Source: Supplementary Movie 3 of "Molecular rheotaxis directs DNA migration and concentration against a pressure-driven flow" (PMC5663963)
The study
The authors film and model how DNA in a low ionic strength reservoir behaves near the opening of a glass microcapillary when a higher ionic strength buffer is pumped out of it. There are no cells and no externally applied electric field.

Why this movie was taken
It is the 1x flow rate (60 psi) member of a flow-rate series in a 10 µm inner diameter capillary; companion movies use 120 and 240 psi. The sample is HindIII-digested lambda phage DNA stained with PicoGreen, so brightness in this single grey-scale channel reports stained double-stranded DNA. The companion 120 psi movie used a 50 cm capillary filled with 100 mM Tris-HCl and 10 ng/µL DNA around it; the same is likely here but not stated. The view is probably head-on to the opening, as stated for Movie 2. Widefield epifluorescence, 10x air objective; the methods give one image per second, with movies assembled at 10x speed. No clock or scale bar is visible in the supplied frames.

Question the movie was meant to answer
How is DNA fluorescence distributed around the capillary opening at this flow rate, and does it change over time?

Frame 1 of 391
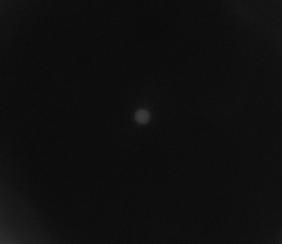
This cell-free system sets DNA, a negatively charged polymer, between outward flow and a salt gradient. HindIII fragments of lambda DNA (about 0.1 to 23 kb), stained with PicoGreen, sit in a low-salt reservoir facing a 10 µm glass bore filled with saltier buffer, probably 100 mM Tris-HCl. Once pumped, the jet should carry DNA away. But chloride diffuses faster than the bulkier Tris cation, so the spreading salt should set up a diffusion potential, negative on the reservoir side, that drives DNA back toward the opening without any applied field. DNA could collect where this inward migration (diffusiophoresis) balances the outflow. The movie tests whether that happens at 60 psi, and whether any accumulation is stable.

At the start, signal is concentrated in a small, compact disc, presumably at the bore, with only a weak, lopsided haze beside it. Nothing yet shows that buffer is flowing. The surrounding zone is nearly dark, consistent with dilute DNA over the capillary face; the brighter corners may be reservoir DNA beyond the glass rim or stray light. The paper's movie without applied flow shows the same disc and haze, so neither needs a trap in front of the opening; the disc is more probably stained DNA inside the bore, or fluorescence guided along it.

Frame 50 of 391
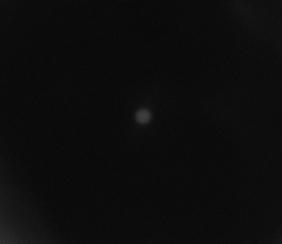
DNA shows no trapping in front of the opening over this interval, about 49 s if each frame is one recorded image. No ring or cloud forms, and the faint haze beside the bore changes only within frame-to-frame flicker, so DNA is not visibly streaming in or out. The bore disc keeps its size, but its signal above the surroundings creeps up by about 15%.

This is what the system would do if pumping had not yet begun. The paper's movie without applied flow likewise keeps a disc and haze and never grows a cloud, so flow is probably still off here, though nothing in the frames reports pressure. The slow rise could be DNA entering the salty bore: negatively charged beads move into a dead-end channel filled with saltier solution [PMC9933534], by the same drift proposed here. A rise this small could also come from lamp or focus drift, and the disc in the no-flow movie does not rise in this way, so DNA entry remains a guess.

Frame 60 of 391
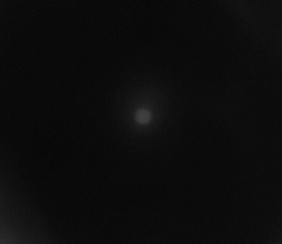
DNA has abruptly spread into the fluid in front of the opening. The bore disc kept its size with only the old faint haze beside it through frame 58, yet by frame 60 a diffuse halo, about five bore widths across, surrounds it. A step within about 2 s suggests that pumping has just started: without applied flow, the paper's companion movie never leaves the disc-and-haze state.

At 60 psi, a 50 cm capillary would carry buffer at roughly 2.6 mm/s, so a jet could cross this halo in well under a second. The first cloud may therefore include DNA pushed out of the bore. The disc does not dim as the halo appears, however, so it is not a store of DNA being emptied, and most of its light probably comes from elsewhere, such as fluorescence guided by the glass. Alternatively, reservoir DNA is beginning to collect as the new salt gradient draws it inward. The halo is offset to one side, perhaps because a cloud ahead of a tilted face projects off-centre. An expelled plug should fade; sustained growth would favour trapping.

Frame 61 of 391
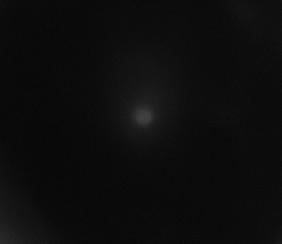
DNA is still spreading from the opening, now mainly to one side. Within one frame, probably 1 s, the halo has stretched into a broad plume reaching about twice as far on the side it already favoured, against only a few micrometres more on the others, while the bore disc hardly changes. The plume's base brightens as it grows, so DNA is probably still being supplied, more than a single puff thinning out.

DNA diffusion alone is too slow: kilobase fragments diffuse only several micrometres in a second, whereas this edge moves roughly 20 to 35 µm, taking the disc as the 10 µm bore. Outflow carrying DNA therefore seems likeliest, with a tilted jet or reservoir drift giving the lopsided shape. Small ions could spread tens of micrometres in a second, so DNA recruited behind an expanding salt gradient remains possible. Neither persistence nor inward movement is yet shown, so trapping remains unproven.

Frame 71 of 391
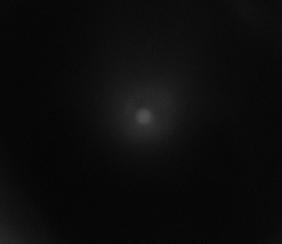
DNA is now building up close to the opening, which moves the evidence toward trapping. By frame 63 an uneven ring about two to three bore widths across surrounds the disc. It widens through frame 66, then blurs into a brighter, broader halo by frame 71. An expelled plug should have thinned, so my outflow-plume reading now looks weaker, although DNA still leaving the bore could contribute.

A ring seen head-on could be a shell of DNA around the emerging buffer, where diffusiophoresis toward the salt roughly cancels an outflow that weakens with distance. Its widening would fit that balance point moving outward as the salt field develops. The paper's faster-flow movies support this: at 120 and 240 psi a dark, DNA-poor hole surrounds the bore inside a doughnut of DNA, so stronger outflow pushes the shell farther out. An inertial vortex ring is unlikely: the Reynolds number is only about 0.03 at the assumed flow speed. Salt-driven flow along the glass face could help shape the ring.

The recorded background dims about equally across the field, even beyond the glass rim, so it gives no evidence of DNA being drained from nearby. Inward transport is not resolved. The halo must now persist.

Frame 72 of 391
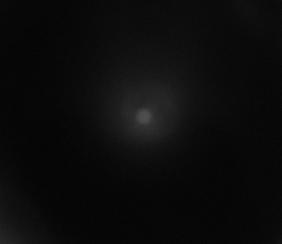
The DNA cloud holds over this one-frame step, probably 1 s. The halo still surrounds the opening with the same offset and nearly the same reach, and the bore disc keeps its size and brightness. Small differences in the halo's texture are no larger than flicker, so neither further growth nor loss can be claimed.

Even this short persistence is informative. At the assumed flow, about 0.2 nL of buffer leaves the bore each second, several times the volume of a hemisphere 25 µm in radius, roughly the bright halo's extent if the disc is the 10 µm bore. A passive puff there should be largely flushed away within a second. The DNA must therefore be held against the outflow, as diffusiophoretic trapping predicts, or be continually replaced. Supply from the bore could still do the latter, so a longer record is needed to separate them.

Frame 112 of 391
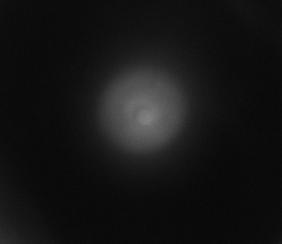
DNA is now accumulating strongly in front of the opening, so trapping is the best reading. Over about 40 s (one image per second), the lopsided halo becomes an oval cloud by frame 85 and a rounder one about five to six bore widths across by frame 92. After that its edge sharpens and its interior brightens while its diameter hardly changes.

Filling behind a nearly fixed boundary suggests that the salt gradient and outflow set the trap's reach early, while DNA arrives more slowly from the reservoir. Salt crosses this distance in about a second, and buffer leaking DNA at a constant rate should level off within seconds. Brightening for tens of seconds therefore implies retention, or a rising supply from the bore, which is less likely. Rising salt is a poor explanation, since it generally weakens PicoGreen fluorescence.

A dim crescent beside the bore may mark DNA-poor buffer emerging off-axis. The cloud is still brightening, so capture probably still exceeds loss.

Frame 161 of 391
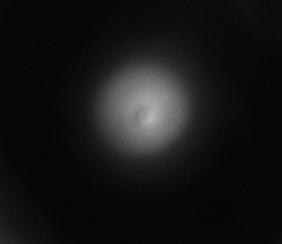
The trap is still filling: DNA keeps accumulating in front of the opening for another roughly 49 s (at one image per second), with capture still exceeding loss. The cloud beside the bore brightens by about half. Filling is fast until about frame 137, slows to roughly a third of that rate until about frame 155, then picks up again. The edge moves outward by less than a micrometre, taking the disc as the bore. A balance between outflow and inward DNA drift would hold the reach nearly constant like this while DNA density rises.

The mouth is losing its lead over the surrounding cloud. The dim crescent now cuts into the disc, whose opposite side becomes the brightest spot, and the disc's excess over its neighbourhood falls by about two thirds. DNA is therefore probably thinner straight above the mouth than beside it, as expected if DNA-poor buffer emerges there, slightly off-axis; the paper's faster-flow movies show a plain DNA-poor hole in this place. Higher salt there could also dim the dye, since 100 mM NaCl lowers PicoGreen-DNA fluorescence by about a third [PMC6198060]. Refraction at the glass rim could help make the light-dark pair. All this weakens the bore as the DNA source. The cloud has not reached steady state.

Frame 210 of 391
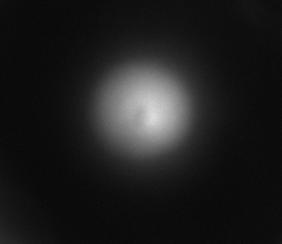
The trap has still not saturated: DNA keeps accumulating for another roughly 49 s (at one image per second), about 150 s after the cloud first appeared. Filling is slowing, however. The cloud beside the bore brightens by about a fifth, at roughly two thirds of the previous interval's average rate, so loss may be starting to catch up with capture or the local supply may be thinning. Its edge moves outward by less than a micrometre, taking the disc as the bore, so density is rising within a nearly fixed reach. Near the bore, outflow falls roughly as distance squared, whereas salt-driven inward drift should fall more slowly, so DNA is pushed out close in and pulled back farther away. That drift could draw DNA from a few hundred micrometres by now, sustaining the supply.

DNA is gathering unevenly: the bright patch beside the bore broadens and merges into the cloud, while the mouth, once the brightest point, is now no brighter than the cloud around it. DNA therefore still seems thinner straight above the opening, as outflow there would predict, although salt dimming the dye could contribute. A tilted outflow could set the sideways bias.

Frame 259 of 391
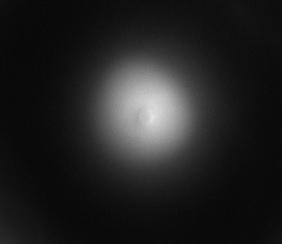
The trap keeps filling, then redistributes its DNA. The PicoGreen-stained core brightens through about frame 246, then fades by about 9% by frame 259, while a fainter skirt brightens by about a tenth and reaches farther into the reservoir. The cloud's total signal hardly changes during the fade, so the DNA is being moved outward more than lost. Crowding could steepen its own gradient, or salt building up in the reservoir could weaken the inward drift. A cloud extending toward or away from the focal plane could look similar, and bleaching could dim the core but not extend the skirt.

The mouth changes at the same time. Its dark side deepens until about frame 240, leaving the whole disc dimmer than the cloud around it, then nearly vanishes by frame 259 as the round bore outline reappears. Fixed refraction at the glass rim would not behave like this, so the dark side more probably marks DNA-poor, salty buffer whose cover of DNA changed, though a focus shift could also sharpen the rim.

From about frame 223 the cloud begins to flatten on one flank, most clearly at frames 235 to 250, then partly rounds again by frame 259, suggesting that reservoir drift or salt-driven flow is reshaping it. Capture persists, but a steady state is not established.

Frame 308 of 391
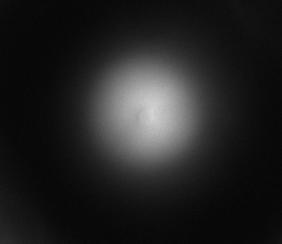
The trap has moved close to a plateau: over roughly 49 s (one image per second) the DNA core stays about equally bright, its small ups and downs no larger than flicker, while the cloud's soft outer edge creeps outward by only a few micrometres, taking the disc as the bore. The core fading I noted at frame 259 therefore did not become a steady decline. Capture and loss now probably nearly balance in the core, with a little DNA still being added farther out.

This hold must be active. Kilobase fragments left to diffuse would spread ten micrometres or more in this time, and the outflow would clear them far sooner. Bleaching or dye shortage could mask continued DNA gain, however.

The flattened flank persists through about frame 275, then rounds out by frame 283 and stays rounder, which suggests a temporary disturbance of the reservoir flow and a trap that restores its own shape.

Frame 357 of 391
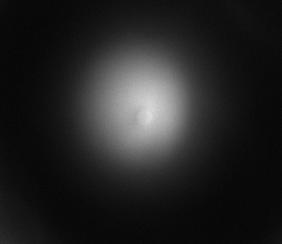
The trap holds its DNA but is being displaced and squeezed. Over roughly 49 s (one image per second) the total signal stays nearly level, so the near-balance of capture and loss continues, yet the core changes with the cloud's shape. It dips by about 5% while the cloud is broad and almost round, around frames 313 to 317, rises about a tenth by frame 333 as one flank flattens and sharpens, then falls back by about frame 341. Fluid pressing on that flank could thicken or compact the DNA above the bore and then let it relax.

By frame 357 DNA reaches farther on the opposite side. The cloud shifts about half a bore width while the bore stays put, so the fluid around the trap has probably changed, through reservoir drift or salt-driven flow. Flattening has now recurred, so my account of a temporary disturbance followed by self-restoration was too simple; the trap tolerates repeated distortion. The paper's 120 psi cloud also changes outline repeatedly, so such distortion is not peculiar to this flow rate.

The bore disc stands out again from about frame 320, increasingly brighter than the cloud around it. DNA may lie closer to the mouth or just inside it, but a small focus change or cloud light guided by the glass could do the same, so DNA entry is unproven.

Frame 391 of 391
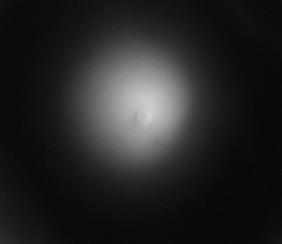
The trap keeps its DNA to the end of the movie, about 330 s after the cloud appeared (at one image per second), but the DNA is still spreading within it. Over these last 34 s the core dims by about 3%, while the cloud reaches two or three micrometres farther on the side away from the flattened flank, taking the disc as the bore. Some DNA is probably moving from core to skirt as salt accumulates and inward drift weakens; bleaching could add to core dimming but not extend the skirt.

The flattened flank becomes more oblique through about frame 374, then softens, consistent with reservoir flow still pressing on the cloud. The bore disc stands out somewhat less from the cloud by the end, so DNA entry into the bore gains no support.

At 60 psi, then, DNA accumulates in front of the opening for minutes and approaches a plateau, as a balance between outflow and diffusiophoresis predicts. The movie does not directly resolve inward migration or establish a strict steady state.

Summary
Stained lambda DNA collects in front of the opening although buffer is being pumped outward. The likely mechanism is diffusiophoresis: as salt spreads from the emerging buffer, chloride outruns Tris, and the resulting diffusion potential draws negatively charged DNA inward until outflow balances it. Times assume one image per frame.

For the first 58 s or so, signal was confined to the bore disc and a faint haze, with the disc brightening by about 15%. The paper's no-flow movie looks the same and never grows a cloud, so pumping had probably not begun. At about 60 s a lopsided halo appeared within about 2 s, probably when outflow started. An uneven ring followed (frames 63–66), then a rounded cloud five to six bore widths across by about 92 s. DNA filled this cloud behind a nearly fixed edge until about 246 s, more slowly between about 137 and 155 s and again between about 161 and 210 s than at first. The core then lost about a tenth of its brightness within about 15 s while the total held, and afterward stayed near a plateau, with swings of several percent as the cloud changed shape. A fainter skirt crept outward and one flank repeatedly flattened. The cloud persisted to the end, about 330 s after it appeared, so DNA was retained or continually replaced.

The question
At 60 psi, DNA fluorescence forms a broad, roughly round cloud around the opening, brightest close to the bore and fading into a diffuse skirt. It does change over time: only the disc and haze show in frames 1–58, a halo appears at 60–61, the cloud rounds by 92–112, brightens through about 246, redistributes by about 260, and then stays near a plateau while spreading and becoming asymmetric.

The movie answers the question clearly for the projected pattern and its time course. It answers only partly whether a true steady state is reached, because the skirt is still growing at the end. It does not show inward migration directly, the cloud's depth or absolute DNA concentration, and it cannot show depletion of the reservoir, because the recorded background wanders across the whole field.

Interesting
First, the mouth loses its lead over the cloud. The bore disc starts as the brightest point, is no brighter than its surroundings by about frame 210, and is dimmer than them at about 220–250. DNA is probably thinner in the emerging buffer; the brief ring at frames 63–66 and the DNA-poor holes at 120 and 240 psi in the companion movies fit this. I am fairly sure of the change, less of its cause, because salt dims PicoGreen (100 mM NaCl by about a third [PMC6198060]) and focus may shift. Side-view or confocal imaging with a salt-insensitive DNA label and a timed pressure step would test it.

Second, after about 246 s the core fades while the skirt extends and the total signal holds. Salt building up in the reservoir could weaken inward drift, or different fragment lengths could settle at different distances. I am fairly sure of the spreading, unsure why. Refreshing the reservoir, using single-length fragments in different colours, and measuring bleaching would separate these.

Third, one flank flattens, partly rounds and flattens again (about frames 223–391) while the bore stays fixed, and the core brightens briefly as the second flattening sets in (frame 333). Reservoir drift or salt-driven flow along the glass could press on the cloud. I am confident of the shape change, but the cause is a guess. Neutral tracer beads and a coated capillary face would test it.

